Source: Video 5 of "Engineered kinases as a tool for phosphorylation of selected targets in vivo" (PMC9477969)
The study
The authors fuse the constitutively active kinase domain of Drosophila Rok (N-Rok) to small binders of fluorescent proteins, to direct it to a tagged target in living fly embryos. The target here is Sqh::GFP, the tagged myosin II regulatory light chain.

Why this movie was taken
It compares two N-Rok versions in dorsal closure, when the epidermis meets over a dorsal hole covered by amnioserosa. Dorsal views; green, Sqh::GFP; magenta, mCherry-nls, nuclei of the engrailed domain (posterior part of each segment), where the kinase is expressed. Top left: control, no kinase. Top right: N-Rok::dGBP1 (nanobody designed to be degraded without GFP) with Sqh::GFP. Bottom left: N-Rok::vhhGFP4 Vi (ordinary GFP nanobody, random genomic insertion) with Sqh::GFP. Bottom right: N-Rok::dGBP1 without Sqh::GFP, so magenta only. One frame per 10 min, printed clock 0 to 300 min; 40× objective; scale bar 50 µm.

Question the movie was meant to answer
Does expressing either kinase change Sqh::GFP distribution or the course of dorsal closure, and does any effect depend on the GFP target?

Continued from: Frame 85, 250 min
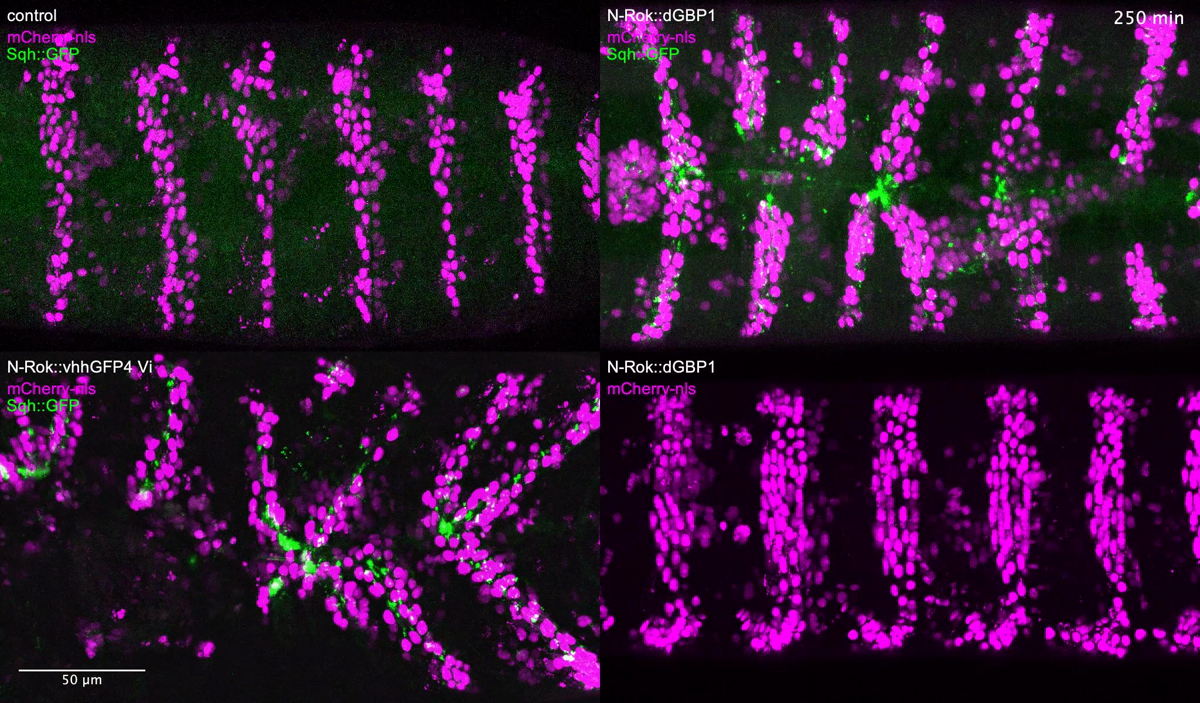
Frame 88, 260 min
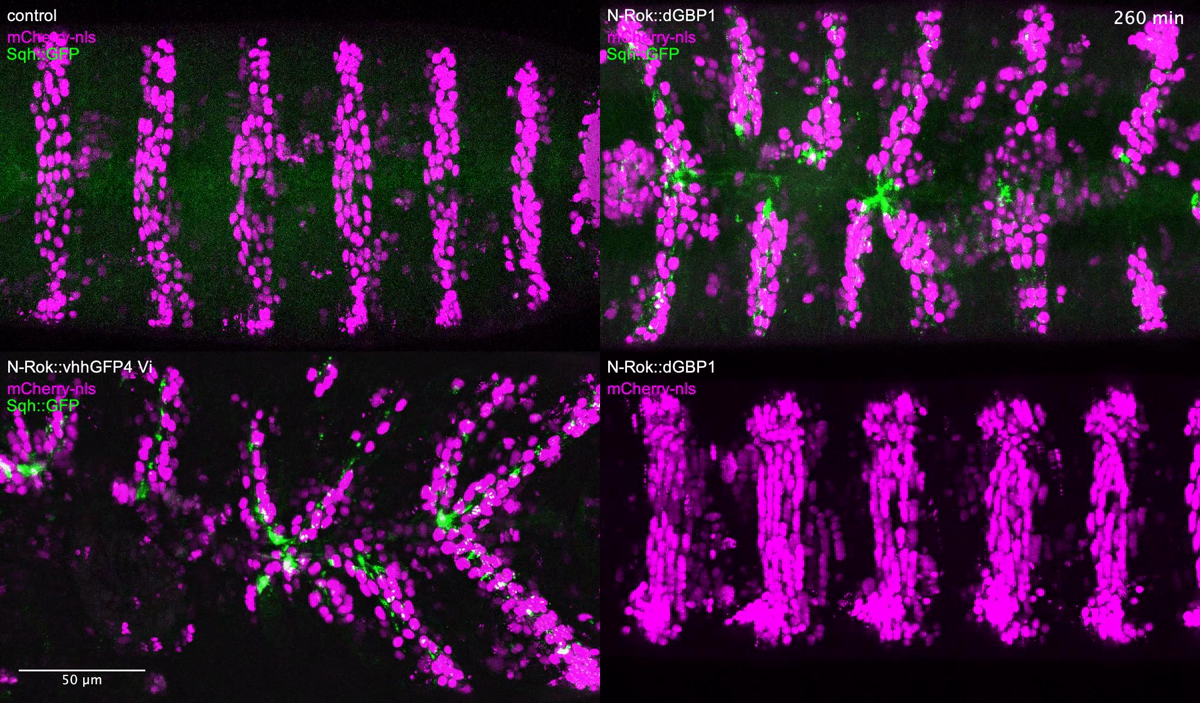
The embryo without Sqh::GFP now moves even more during the scan: its nuclei are drawn into long dorsoventral files of repeated, overlapping copies, so the denser stripes reflect rolling, probably from muscle twitching, and not more cells. Its stripes stay continuous, so the epidermis remains closed with kinase present but no GFP target. The control also stays sealed; its stripes broaden and straighten again, so their slimness at 250 min was probably a passing stretch or roll.

The N-Rok::dGBP1 embryo with Sqh::GFP remains stalled. Its myosin foci stay compact and about 80 µm apart, no longer separating, and stripe tips still face each other unjoined. At the posterior canthus the inverted Y holds, with a partner stripe of the opposite flank still ending free. Over-contraction probably drags non-partner segments together.

The vhhGFP4 foci persist, now about 65 µm apart, and the wound stays open.

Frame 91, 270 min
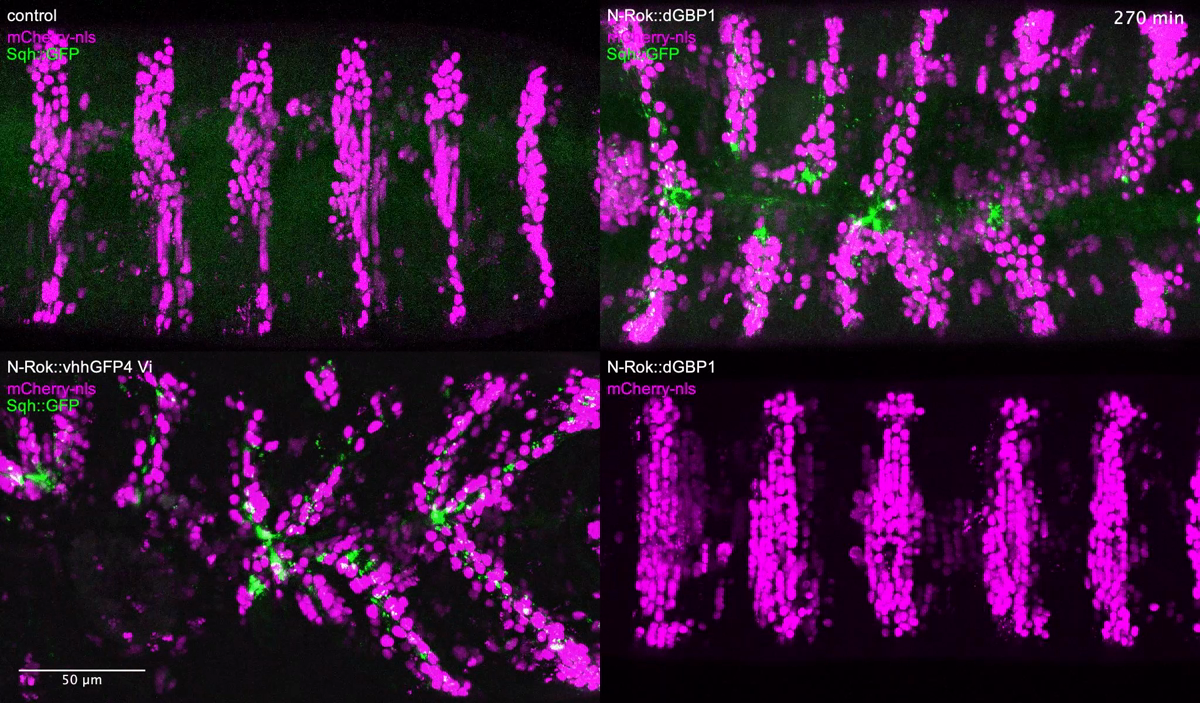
The control embryo now moves within a scan as the kinase embryo without Sqh::GFP does, so this motion, probably muscle twitching, belongs to normal late development and is not a kinase effect. Control nuclei are drawn into dorsoventral files in several stripes, which narrow sharply on one flank without breaking, so the epidermis stays sealed. Without Sqh::GFP, the flank clusters largely withdraw from one lateral edge and crowding shifts toward mid-stripe, as expected if the embryo rolled back; its stripes remain continuous.

The N-Rok::dGBP1 embryo with Sqh::GFP carries its whole dorsal midline roughly 10 µm toward one flank, also probably a roll. Its two main myosin foci move together at constant spacing, and the stripe tips between them stay unjoined, so closure remains stalled. Another Sqh::GFP clump, in the stripe behind the posterior canthus, is brighter, through further assembly or a better view.

The vhhGFP4 wound stays open. Its anterior focus moves a few micrometres forward, leaving the foci nearly 70 µm apart, so the puckered tissue between them is being stretched rather than gathered.

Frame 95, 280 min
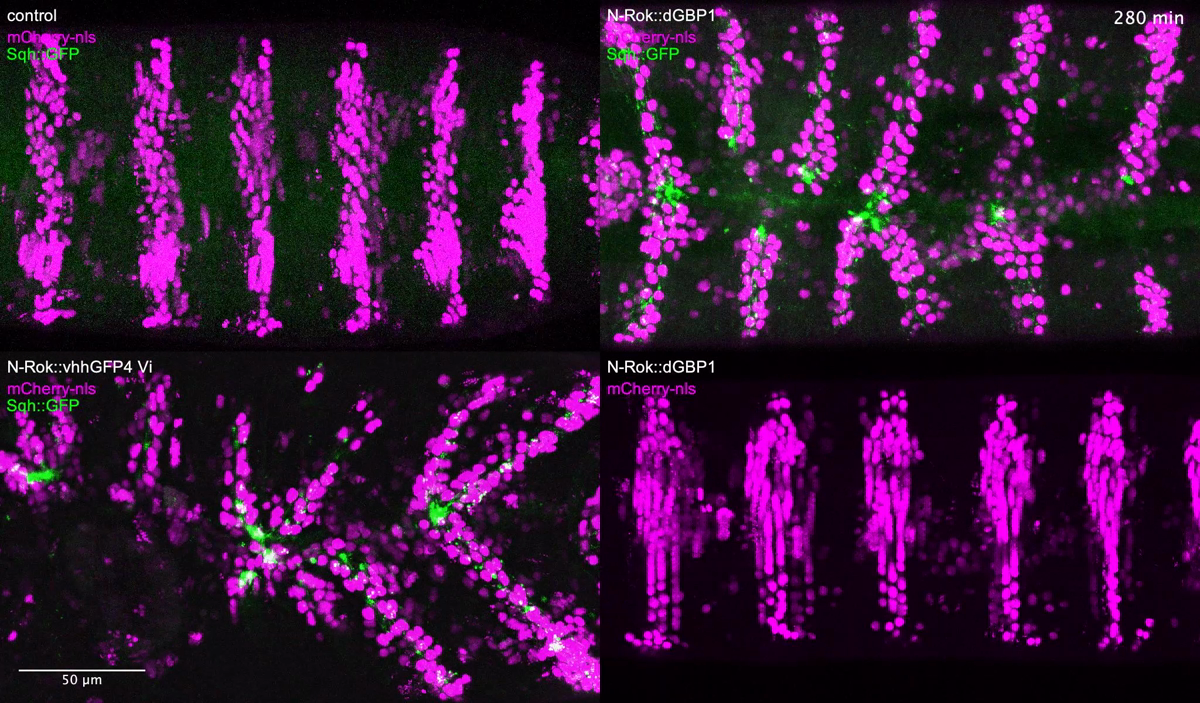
The two sealed embryos are still moving as whole bodies, probably from muscle twitching. In the control, nuclei now crowd on one flank at nearly the same dorsoventral level in most stripes, while the rest of each stripe spreads out. So synchronised a pattern fits a roll during the scan better than local contraction or division. Without Sqh::GFP, nuclei draw out into long dorsoventral streaks, yet stripes still cross the midline unbroken, so tissue continuity survives the movement.

The N-Rok::dGBP1 embryo with Sqh::GFP lay quieter in this scan: its nuclei resolve singly and the dense stripe ends at the flanks thin out. Even so, its myosin foci keep their spacing and facing stripe tips remain unjoined, so closure is still stalled. The clump behind the posterior canthus keeps the size it had at 270 min, so myosin stays assembled there too.

The vhhGFP4 foci stay compact and about 70 µm apart, with the wound open.

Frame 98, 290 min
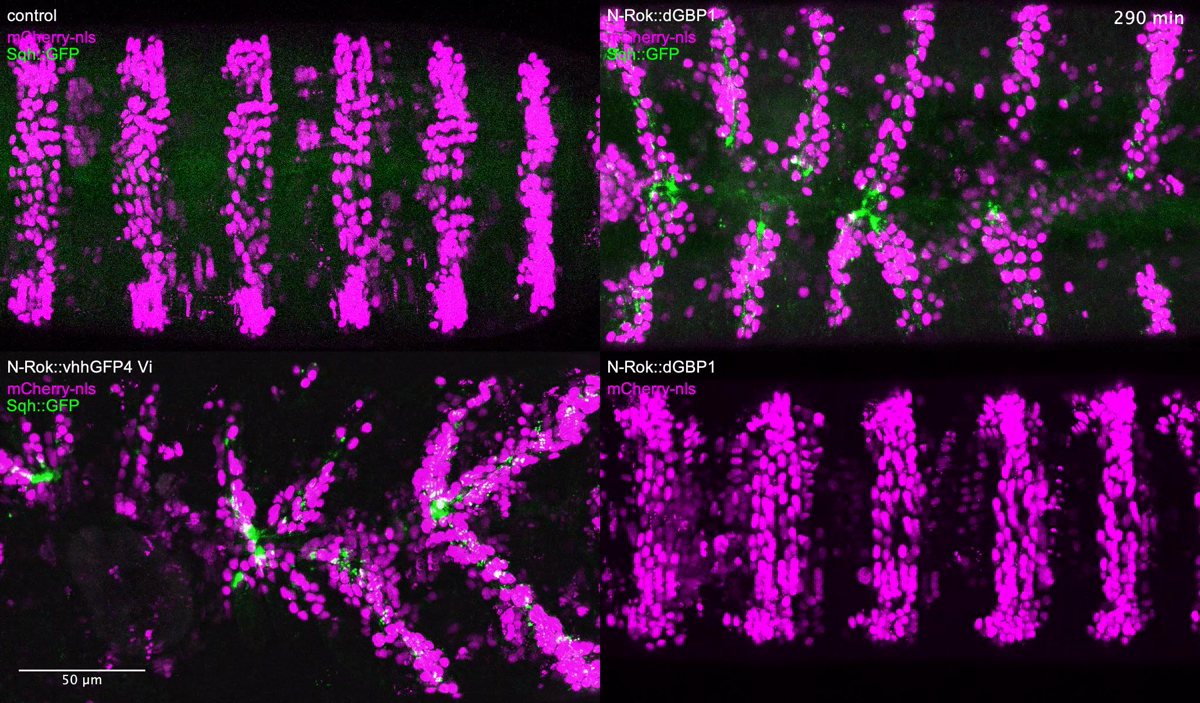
Whole-body movement, probably muscle twitching, continues in both sealed embryos, but the epidermis shows no lasting change. In the control, the one-sided crowding of nuclei is gone and both lateral ends of the stripes are now crowded. Without Sqh::GFP, the long streaks give way to mostly separate nuclei, again bunched at the flanks. Reshuffling this fast, with stripes unbroken across the midline, fits rolling during the scan better than division or cell rearrangement.

The vhhGFP4 embryo may now be twitching too. Nuclei in its posterior limbs look elongated and more crowded, so its muscles may work although the wound stays open. Its Sqh::GFP foci are now nearly 75 µm apart, against about 60 µm at 250 min, because the anterior focus has been drawn forward. Sustained myosin clumping is therefore no longer pulling the two puckers together.

The N-Rok::dGBP1 embryo with Sqh::GFP stays quiet. Its myosin clumps barely shift and facing stripe tips remain unjoined, so persistent over-assembly is still not bringing closure to completion.

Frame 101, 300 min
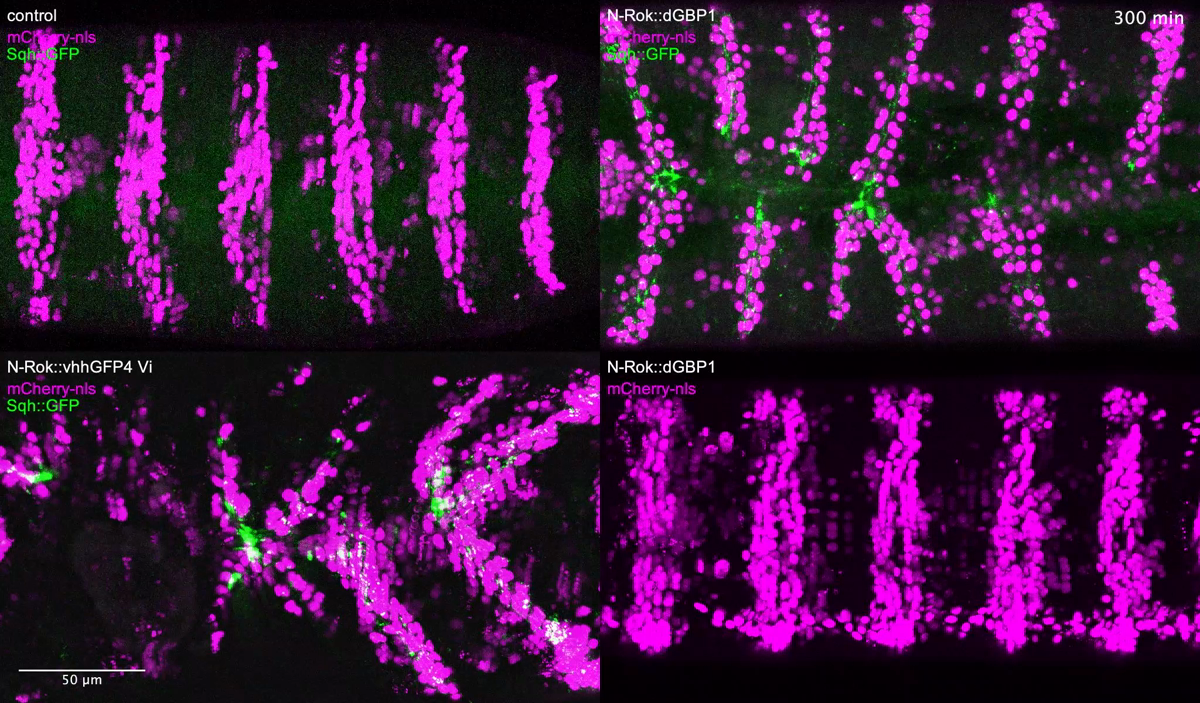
The final scan leaves the outcome unchanged: two embryos stay sealed and both embryos with kinase plus Sqh::GFP stay defective. In the N-Rok::dGBP1 embryo with Sqh::GFP, star-shaped myosin clumps still mark both canthi, nearly 80 µm apart, and a faint Sqh::GFP line still runs between them. Facing stripe tips remain unjoined, with more than 30 µm between them, so zipping has not resumed.

The vhhGFP4 wound stays open. Its posterior focus looks broader and brighter among crowded nuclei, probably because of movement during the scan, and its anterior focus lies slightly further forward again.

Control stripes slim again and nuclei bunch midway, while without Sqh::GFP a row of nuclei bridges the stripes along one flank, probably smeared or rolled into view. Both fit twitching.

Overall, either kinase over-assembles myosin and impairs closure. N-Rok::dGBP1 appears harmless without its target, though that rests on one embryo and vhhGFP4 lacks this control.

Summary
In dorsal closure, amnioserosa contraction and a leading-edge actomyosin cable draw two epidermal flanks together until they zip and fuse. In other work, Rok activates myosin II by phosphorylating Sqh. Here constitutively active N-Rok is brought to Sqh::GFP in the engrailed domain.

In the control, Sqh::GFP forms a fine cable. The hole narrows sharply by 80 min and seals by about 100 min, with stripes aligned and a mostly diffuse midline band at 120 min.

With N-Rok::dGBP1 and Sqh::GFP, myosin is already clumped at stripe tips at 0 min. Closure lags and reaches a slit by 190 min, then stalls: the canthi spread from about 50 to 80 µm apart by 250 min, with some stripes misjoined or unjoined. The vhhGFP4 embryo is similarly clumped. Both anterior margins draw back between 90 and 120 min, one leaving view; the rest puckers into myosin-rich foci from about 160 min, and a wound remains.

Without Sqh::GFP, N-Rok::dGBP1 stripes are almost all continuous by 120 min and complete by 160 min. Later smearing and rolling probably reflect muscle twitching.

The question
The movie answers partly. Both kinases go with Sqh::GFP clumping within engrailed stripes, compared with the control's fine cable (0 and 120 min), and with abnormal closure: delayed and incomplete with N-Rok::dGBP1, torn and puckered with vhhGFP4 (120 to 300 min). For N-Rok::dGBP1, closure looks normal without Sqh::GFP (120 to 160 min), supporting target dependence. The vhhGFP4 version has no such control here.

One embryo per condition and different starting stages limit the timing comparison. Still, from a similar opening length of about 150 µm the control shortens to 50 µm in 40 min, while the N-Rok::dGBP1 embryo with Sqh::GFP goes only from about 155 to 65 µm in 80 min. The movie does not measure phosphorylation, and without a kinase-dead fusion it cannot exclude clumping by the binder. Companion movies of the same study make that unlikely: embryos with kinase-dead N-Rok::vhhGFP4, the vhhGFP4 binder alone or N-Rok without a nanobody keep a continuous cable and close (Videos 1 and 2), and an embryo with N-Rok::vhhGFP4 Vi and cadherin::GFP also closes (Video 6). In the GFP-free embryo dGBP1 should be degraded, so its normal closure may reflect little remaining kinase.

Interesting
1. Myosin clumps are strongest where stripes meet the leading edge, from 0 min. Existing cable filaments or tension may seed assembly. I am confident of the pattern, not the cause. Laser-cutting the cable, or imaging phospho-Sqh and actin, would test this.

2. In the N-Rok::dGBP1 embryo with Sqh::GFP, two neighbouring stripes of one flank meet a single opposing stripe at the posterior canthus (210 to 300 min). Over-contraction may override segment matching, which in other work has been attributed to filopodia and to later correction of stripe width [PMC6469929]. The geometry is fairly clear, but fusion is uncertain. Imaging membranes and filopodia in more embryos, with a kinase-dead control, would help.

3. Large mCherry nuclei lie in the gap at 0 min, probably in amnioserosa cells, but few Sqh::GFP clumps accompany them. The driver may therefore put kinase in amnioserosa, which may respond less. I am moderately sure of cell identity, unsure of kinase level. An amnioserosa marker, kinase staining and amnioserosa- or epidermis-only drivers would separate the contributions.

